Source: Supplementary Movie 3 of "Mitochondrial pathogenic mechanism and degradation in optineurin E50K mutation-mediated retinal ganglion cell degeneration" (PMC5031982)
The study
OPTN E50K is a mutation associated with normal tension glaucoma. The authors examine mitochondria in aged E50K transgenic mice and in cultured primary retinal ganglion cells purified from postnatal day 3–5 Sprague-Dawley rats and transduced with AAV2 constructs.

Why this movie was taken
It is the E50K half of a live-imaging comparison of mitochondrial transport in axons; a matching movie shows a control cell with AAV2-GFP. This cell was transduced with AAV2-OPTN E50K-GFP for 2 days and chosen because it was GFP-positive. The movie shows one channel in greyscale: MitoTracker Red CMXRos (12.5 nM), which labels mitochondria. It is a confocal time-lapse (60× water objective, 37 °C), one frame every 3 s for 3 min. It is a single panel; the clock is min:s. The first frame's labels give anterograde as rightward and retrograde as leftward. Scale bar 20 µm.

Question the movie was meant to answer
How do mitochondria behave in the axon of a retinal ganglion cell expressing OPTN E50K, in terms of movement, direction, speed and length?

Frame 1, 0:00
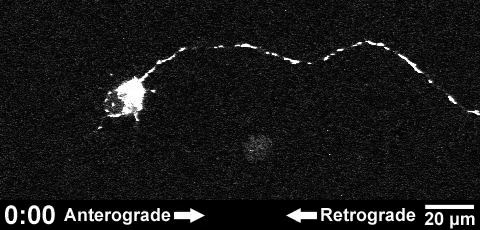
This retinal ganglion cell must supply ATP and calcium buffering along a thin axon far longer than its soma. Work in other neurons shows that it does so by moving mitochondria along microtubules: kinesin-1, through Miro and TRAK adaptors, carries them outward, dynein brings them back, and many stay docked where demand is high. Fusion and fission set their length, and damaged ones can be cleared by mitophagy, in which optineurin is an autophagy receptor. The experiment asks whether E50K, which is thought to alter optineurin's interactions, changes this traffic or shortens the mitochondria.

At the start, the cell holds a substantial mitochondrial pool that was polarized when stained: MitoTracker Red CMXRos enters according to membrane potential but then binds covalently and stays after the potential is lost (PMC11083894), so brightness from here on reports where mitochondria are, not their health. Mitochondria crowd one side of the soma, too bright to resolve singly, beside a dim rounded area that is probably the nucleus. A few enter short processes, probably dendrites. The single axon is populated throughout its roughly 150 µm in view, with short puncta and rods of several micrometres separated by gaps; the longest stretches may be neighbours lying end to end. Nothing suggests a depleted or broken axon, but one frame cannot tell docked mitochondria from moving ones, nor show an E50K effect without the control.

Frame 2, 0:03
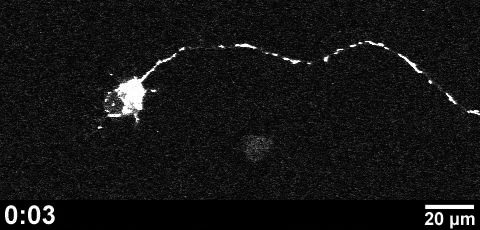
Most of the axon's mitochondria are holding position over these 3 s, which fits organelles docked on the cytoskeleton or pausing between runs. The long stretches along the mid-axon and the distal axon, and most gaps between them, stay in register. In retinal ganglion cell axons of frog tadpoles, moving mitochondria average about 0.6–0.8 µm per second (PMC12599881), so a sustained run would cover roughly 2 µm here. A fast-moving majority would already have rearranged this pattern, but slow or pausing mitochondria could escape notice.

A few small mitochondria shift by about that much. In the sparse stretch of the proximal axon, a short one closes the gap of about 2 µm to its outward neighbour; on the rise beyond the mid-axon trough, another moves a similar distance outward; and in the distal axon, the cluster short of the field edge extends about 1.5 µm toward the soma. Both directions may therefore be in use already, but one interval cannot secure a run. Neither fission nor fusion is evident, and the soma's pool is essentially unchanged.

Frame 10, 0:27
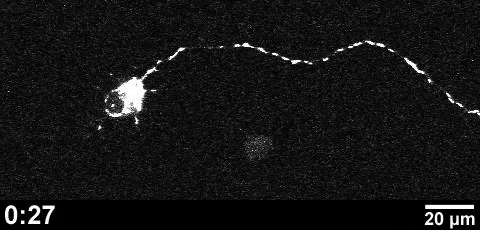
The axon is running two-way mitochondrial traffic past docked organelles, so transport persists in this E50K-expressing cell. In the distal axon, a rod about 6 µm long pulls away from a short mitochondrion that stays put and heads toward the soma, covering 5–6 µm by 0:12 (roughly 0.6 µm/s), probably driven by dynein. By about 0:15 it reaches a stationary punctum and can no longer be followed separately. From 0:18, short mitochondria move outward through the same segment, and by 0:27 one lies beyond the docked pair, presumably carried by kinesin-1. Whether any of these is the same rod reversing is unclear.

In the sparse proximal stretch, two small mitochondria run outward one after the other, the first by 0:12 and a fainter second at about 0:15–0:24. Each covers several micrometres at about 0.7–0.8 µm/s and appears to pass a docked punctum, so docked organelles do not block the track.

Nearer the soma, a longer mitochondrion or train creeps outward much more slowly: its soma-side end gains 2–3 µm from 0:09, opening a gap behind it as it closes on the docked mitochondrion at the proximal bend. The thick distal stretch barely moves, and the soma's pool stays put.

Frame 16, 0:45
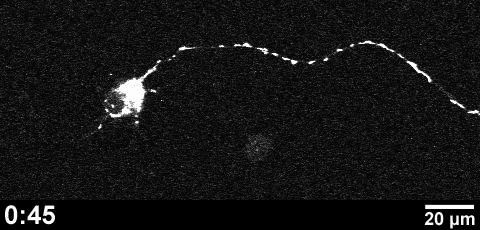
A long mitochondrion, or a tight train, is now sliding outward past the docked one at the proximal bend, the largest movement of this interval. Its soma-side end gains about 6 µm and reaches the bend by 0:45, leaving two small puncta behind, while from about 0:36 its leading end emerges beyond the bend and gains about 4 µm. Both ends advance at about 0.3 µm/s, slow for a kinesin-1 run but steady, as if the cargo drags or pauses often. Movement of both ends argues against simple stretching.

In the mid-axon trough, a short mitochondrion moves about 2 µm toward the soma until 0:30, then reverses and travels 3–4 µm outward by 0:45. One organelle carrying both motor types would behave this way.

In the distal axon, the short mitochondrion on the soma side of the cluster joins it by about 0:33 in one rod-like stretch, which then barely moves. Just proximal, the outer end of the thick stretch reaches the stationary punctum, intermittently from 0:36 and continuously by 0:42–0:45. Between 0:42 and 0:45, a short mitochondrion upstream appears to advance 3–4 µm outward, though one interval cannot secure its identity. These contacts could precede fusion, but end-to-end docking or overlap would look identical.

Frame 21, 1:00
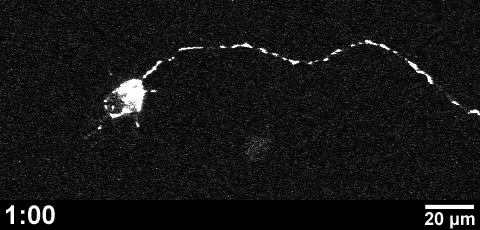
Mitochondria are still moving outward past docked ones along this axon, so anterograde traffic continues. At the proximal bend, the sliding stretch now reaches nearly 10 µm from the docked mitochondrion to its leading end, which keeps advancing at about 0.2 µm/s. The soma-side end appears fixed because the docked mitochondrion lies there; the moving organelle's own tail is hidden beneath it. That fits kinesin-1 drawing one mitochondrion past an overlapping partner, although arrival of further material from the soma side would look similar.

The mitochondrion that turned outward in the mid-axon trough now runs onto the rise, covering nearly 10 µm between 0:48 and 1:00 at about 0.8 µm/s, and appears to pass a docked mitochondrion at about 0:54. A creeping organelle can therefore switch to a fast run.

In the distal axon, the rod-like stretch formed by about 0:33 splits by 0:54, and its outer part has joined the stretch at the field edge by 0:57, leaving a short mitochondrion behind. That argues for docking or overlap rather than lasting fusion, although fission remains possible.

The mitochondrion in the process directly beneath the soma shifts about 1 µm outward, whereas the one in the process on the side away from the axon stays put.

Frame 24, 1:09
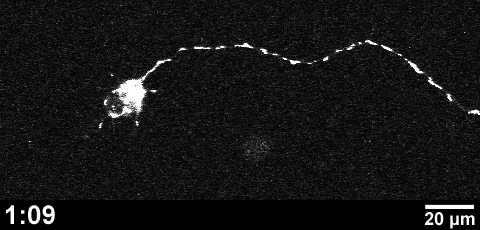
This axon's mitochondria are separating and running in both directions, so the cell still has outward and inward motor activity. In the sparse stretch beyond the proximal bend, a short mitochondrion leaves the group before the first crest and runs about 7 µm toward the soma by 1:09, passing a docked punctum at about 0.8 µm/s, which fits dynein. It heads toward the sliding stretch, which by 1:03 has come clear of the docked mitochondrion at the bend and continues outward at about 0.3 µm/s, still roughly 7 µm long. A nearly constant length favours one mitochondrion that slid past another over stretching, though division cannot be excluded.

In the distal axon, the thick stretch breaks between 1:03 and 1:06, opening a gap of about 2 µm. Its soma-side half stays put while the far half's leading end gains roughly 4 µm by 1:09, probably pulled by kinesin-1. The short mitochondrion beyond it comes to meet it, moving about 3 µm toward the soma, mostly after 1:03 at about 0.5 µm/s, which fits dynein.

On the mid-axon's rise, the running mitochondrion clears another docked neighbour from 1:03 and reaches the next puncta by 1:09, at a little under 1 µm/s.

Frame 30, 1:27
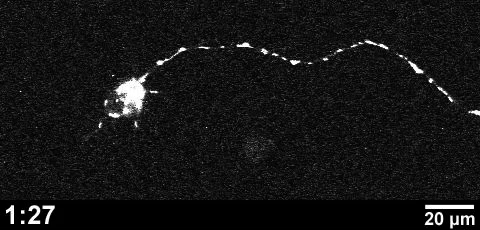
Mitochondria are separating at the base of the axon, so exchange between soma and axon remains possible. Through 1:12 they form a continuous stretch from the soma to a bright, stationary mitochondrion. It thins by 1:18, breaks into pieces by 1:21, and by 1:24 is cleared: some material lies in a short process at the soma's edge and some has joined the stationary mitochondrion, which is larger on its soma side. Movement both ways fits this best, but no single piece can be followed into the soma. Beyond the stationary one, a thinner mitochondrion reaches outward and meets the next at the bend by 1:24, at a pace fitting kinesin-1.

In the sparse stretch, the inward-running mitochondrion touches the sliding stretch by 1:15, then one of similar size leaves outward at about 1 µm/s and regains the group before the first crest by 1:24. A reversal is the simplest reading, though an exchange of organelles is possible. The sliding stretch itself stops at about 1:15.

In the distal axon, a short mitochondrion runs outward from 1:15 and joins the field-edge stretch by about 1:24. From 1:24, the rod lying against the outer punctum leaves it, advancing about 4 µm and nearly reaching the next cluster by 1:27. The thick stretch behind stays docked.

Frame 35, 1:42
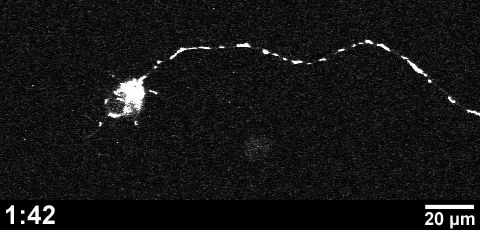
Mitochondria parked for many seconds are resuming outward runs along this axon, so docking is reversible here. In the distal axon, the rod that left the outer punctum slides onto the short docked mitochondrion of the next cluster, which looks like a chain compacting from about 7 to 5 µm between 1:30 and 1:33. A rod of similar length emerges on the far side by 1:36, lies clear of the docked one by 1:39, and has joined the field-edge stretch or left view by 1:42. Its overall pace, a little over 1 µm/s, fits a kinesin-1 run past a docked neighbour; entry from the edge cannot be fully excluded.

Near the soma, the bright stationary mitochondrion first merges visually with its outward neighbour. From 1:36, material draws away from it outward, its tail gaining 2–3 µm by 1:42, while a leading end appears beyond the bend and reaches the mitochondrion parked there. A small docked mitochondrion stays behind, so the bright one was probably more than one, though fission is possible.

By 1:36, a thin mitochondrion also reaches outward from the first crest and meets the next one down the slope by 1:39, at roughly 1 µm/s. The thick distal stretch remains docked.

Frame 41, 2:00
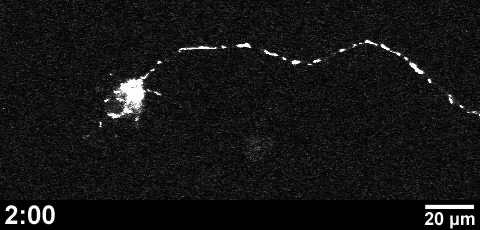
One small mitochondrion now makes a long outward run through the mid-axon, so kinesin-1 can carry cargo processively past many docked organelles here. The mitochondrion that left the first crest passes down the slope from 1:45, crosses the trough by 1:54 and reaches the foot of the rise by 1:57, covering about 20 µm at roughly 1.2 µm/s. Its identity is inferred across brief overlaps. At the same time a docked mitochondrion at the start of the rise lets go and starts toward the soma from about 1:51, closing on it by 2:00.

At the proximal bend, the second sliding stretch's tail gains roughly 4 µm by 1:54, then pauses, while its far end, overlapping the mitochondrion parked beyond the bend, emerges about 3 µm past it by 2:00.

In the distal axon, the thick stretch reaches its outer punctum by 1:45, then parts from it. A short mitochondrion lies just past the punctum at 1:51 and reaches the next cluster by 1:54. By 2:00 another lies between that cluster and the field edge.

The mitochondrion in the process beside the axon base reaches 1–2 µm further outward by 2:00, whereas the one directly beneath the soma retreats about 1.5 µm toward it and dims.

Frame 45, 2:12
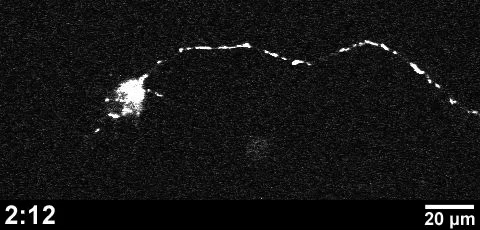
Two mitochondria are passing each other in the mid-axon, so outward and inward motors work on the same stretch at once. The inward one, formerly docked at the start of the rise, runs from there to the small punctum beyond the trough by 2:06 and meets the trough's large mitochondrion by 2:09–2:12, about 0.5 µm/s, leaving its old site empty. The outward one is clear of it by 2:03 and reaches the next mitochondrion up the rise by 2:06 at about 1 µm/s. It is probably the organelle that has just crossed the trough; the two overlap at 2:00, so separation of one pair remains possible.

The sliding stretch leaves a punctum at the proximal bend and, thin at its front, runs on past the mitochondrion parked beyond the bend and the next punctum, reaching the first crest's group by 2:12. In the distal axon, a small punctum meets the thick, still-docked stretch by 2:09. The outer punctum enlarges, then a second appears about 3 µm further out at 2:12, probably one that passed through.

In the process on the side of the soma away from the axon, a mitochondrion moves nearly 3 µm outward after 2:06, while the one directly beneath the soma can no longer be separated from it. Dendritic microtubules have mixed polarity in other neurons, so direction does not identify the motor.

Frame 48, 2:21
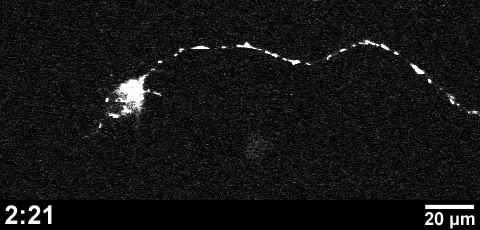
The axon's mitochondria are again running in both directions, breaking up and rebuilding the chain. On the mid-axon's rise, a short mitochondrion slides off its neighbour and travels about 4–5 µm toward the soma, mostly after 2:15 at roughly 1 µm/s, which fits dynein. Its partner stays put, as expected if two overlapping organelles separate, though fission would look alike.

In the proximal axon, the nearly continuous stretch parts by 2:18 as the slider's tail clears the sparse segment and enters the first crest's group, leaving a parked rod and a punctum behind. By 2:21 a thin mitochondrion reaches about 4 µm outward from the crest, nearly meeting the next one. It may be the same organelle coming through, probably by kinesin-1. Behind it, a small mitochondrion leaves the proximal bend toward the soma, moving 2–3 µm by 2:21.

In the distal axon, the punctum that appeared at 2:12 keeps moving outward at about 0.8 µm/s and joins the next cluster by 2:21, so it was in mid-run rather than docked. The thick stretch remains docked.

In the process away from the axon, the mitochondrion reverses, returning about 2 µm by 2:18, so its outward run was not a lasting delivery.

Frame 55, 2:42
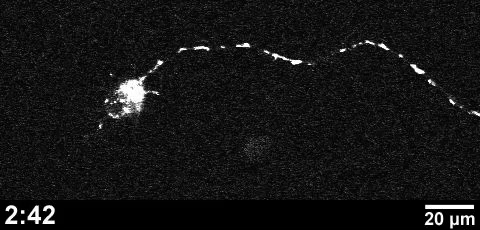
The axon's mitochondria continue to run both ways, and two inward runs prove sustained. On the mid-axon's rise, the short mitochondrion covers about 7 µm between 2:21 and 2:27 at roughly 1.2 µm/s and meets the small docked punctum beyond the trough; material then appears to continue to the large trough mitochondrion by 2:33. Its path stays nearly empty, which fits a processive dynein run ending at docked neighbours. Nearer the soma, the small mitochondrion that left the bend runs on inward at about 1 µm/s and reaches the docked one at the axon base by 2:27.

The thin mitochondrion emerging from the first crest meets the next one by 2:24, and its tail leaves the crest by 2:27, so it moves outward as a whole.

In the distal axon, the cluster splits by 2:30. Its outer piece is gone by 2:36 as the field-edge stretch brightens, so it probably moved outward by kinesin-1, leaving a docked rod behind. Upstream, thin material spreads past a punctum from 2:30 and reaches the thick stretch by 2:36, where it merges visually or passes on.

At the axon base, faint mitochondria fill the gap between soma and docked one by 2:42, probably arriving from one side or both.

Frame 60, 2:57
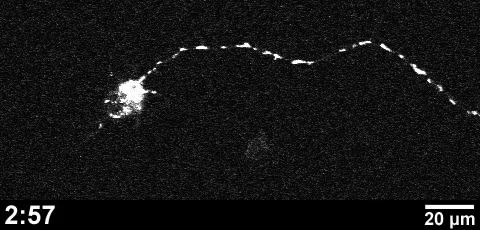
The axon's mitochondria are separating outward in several places, so transport in this E50K-expressing cell persists almost to the end of the recording. Beyond the axon base, small mitochondria draw away from the docked one from 2:48, spread across several micrometres of previously empty axon and nearly reach the bend by 2:54, at about 0.5–1 µm/s. Kinesin-1 probably draws overlapping organelles apart here, although fission cannot be excluded.

In the mid-axon trough, the large mitochondrion parts from its soma-side neighbours by 2:54, and a thin segment extends from its outer end to the next punctum. That fits a small mitochondrion arriving from the slope and passing over it better than a whole-rod run. The group at the second crest instead shifts about 2 µm toward the soma, parting from its outward neighbours.

In the distal axon, a small mitochondrion has come off the outer punctum by 2:48 and sits about 5 µm beyond it by 2:54, brightening by 2:57. The thick stretch stays docked. The mitochondrion in the process away from the axon stays put, while the one beside the axon base draws back about 1 µm. Whether E50K changes any of these speeds or lengths still requires the control.

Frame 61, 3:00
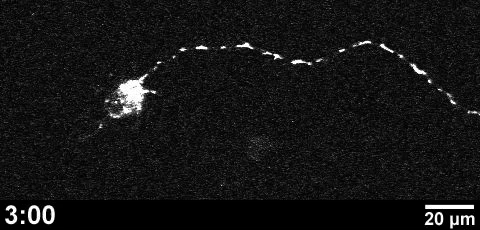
The axon's mitochondria are still making outward runs as the recording ends, so this E50K-expressing cell keeps its transport machinery working throughout. In the distal axon, the punctum that appeared by 2:54 dims to a faint remnant while material appears about 4–5 µm further out, nearly against the next docked mitochondrion. If it is the same organelle, it moved at roughly 1.5 µm/s, among the fastest steps here. That fits a kinesin-1 run resuming after a pause, though a single interval leaves its identity uncertain. In the mid-axon trough, a small mitochondrion now lies 2–3 µm beyond the outer end of the large one, supporting one organelle sliding off another, although fission is possible. On the slope after the first crest, a small mitochondrion instead moves about 2 µm toward the soma.

The thick distal stretch, the first crest and the mitochondrion in the process away from the axon hold their places. Over three minutes, this axon therefore shows many docked mitochondria with traffic passing both ways between them: slow slides at about 0.2–0.4 µm/s, and faster runs at about 0.5–1.5 µm/s, some of which cover tens of micrometres. Apparent lengths change as neighbours meet and part, so an E50K effect on length or speed must be judged against control cells.

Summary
A retinal ganglion cell supplies its long axon by balancing motor-driven mitochondrial transport against docking. Studies in other neurons assign outward runs to kinesin-1 and inward runs to dynein. Here, a dense, MitoTracker-loaded somatic pool persisted, though its brightest area shrank, as focus drift or bleaching could cause. In the axon, docked mitochondria held many sites while others travelled past them. Inward movement began early: a distal rod moved toward the soma by 0:12. From 0:09 to about 1:15, a long mitochondrion or train slid slowly outward past the docked one at the proximal bend, and a second followed from 1:36, reaching the first crest by 2:12. A short mitochondrion reversed in the mid-axon trough at 0:30 and then ran outward about 25 µm to the second crest by about 1:18. The longest run went from the first crest to the rise between 1:36 and 2:06, about 35 µm at roughly 1.2 µm/s, passing a formerly docked mitochondrion that ran inward. Further inward runs crossed the trough by 2:33 and joined the bend to the axon base by 2:27. Small outward departures continued to 3:00.

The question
The movie answers this partly. In this E50K-expressing axon, transport is active both ways. Of the runs of about 7 µm or more that I could follow, about nine went outward and five inward, and the longest were outward; identities were inferred where organelles overlapped. Fast runs went at about 0.5–1.2 µm/s, with single steps up to 1.5 µm/s, and slow slides at about 0.2–0.4 µm/s. Apparent lengths range from puncta to stretches near 10 µm; clearly separated moving rods were about 5–7 µm, but overlap prevents reliable measurement of most. The matching AAV2-GFP cell also shows two-way runs and slow slides past persistent sites. The E50K axon kept its bright positions somewhat more constant (58% still bright after 60 s, against 48%, for each axon's brightest 30%), but it is more densely filled and there is one cell of each, so this does not show an E50K effect. In frog tadpole optic nerve, E50K did increase the stationary fraction (PMC12599881).

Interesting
1. The axon keeps mitochondria at particular sites, notably the first crest, the mid-axon trough, the thick distal stretch and the punctum beyond it, which were occupied in every frame. These may be anchoring or high-demand sites. Persistent occupancy is fairly certain; unchanged organelle identity is not, since runs pass through them. Photoactivating single mitochondria and depleting syntaphilin would test anchoring.

2. Stretches that seem to extend with one end fixed are often moving mitochondria overlapping a docked one. At the proximal bend the tail arrives on one side (0:09–0:45), the front leaves on the other (0:36–1:00), and a piece of about 7 µm comes clear by 1:03. Passing is my favoured, fairly confident explanation there; elsewhere fission or elongation remains possible. Matrix photoactivation with super-resolution imaging and DRP1 inhibition would separate them.

3. Mitochondria in the short, dendrite-like processes move back and forth. Beside the axon base, one reaches about 2 µm further at 2:00–2:24 than at 3:00. Directly beneath the soma, one retreats from about 1:48 and cannot be separated from the soma after 2:06. On the side away from the axon, one moves nearly 3 µm out and back between 2:06 and 2:18. Reversible transport or focus change could explain these; confidence is low to moderate. Volumetric imaging with microtubule-polarity and dendritic markers would help.

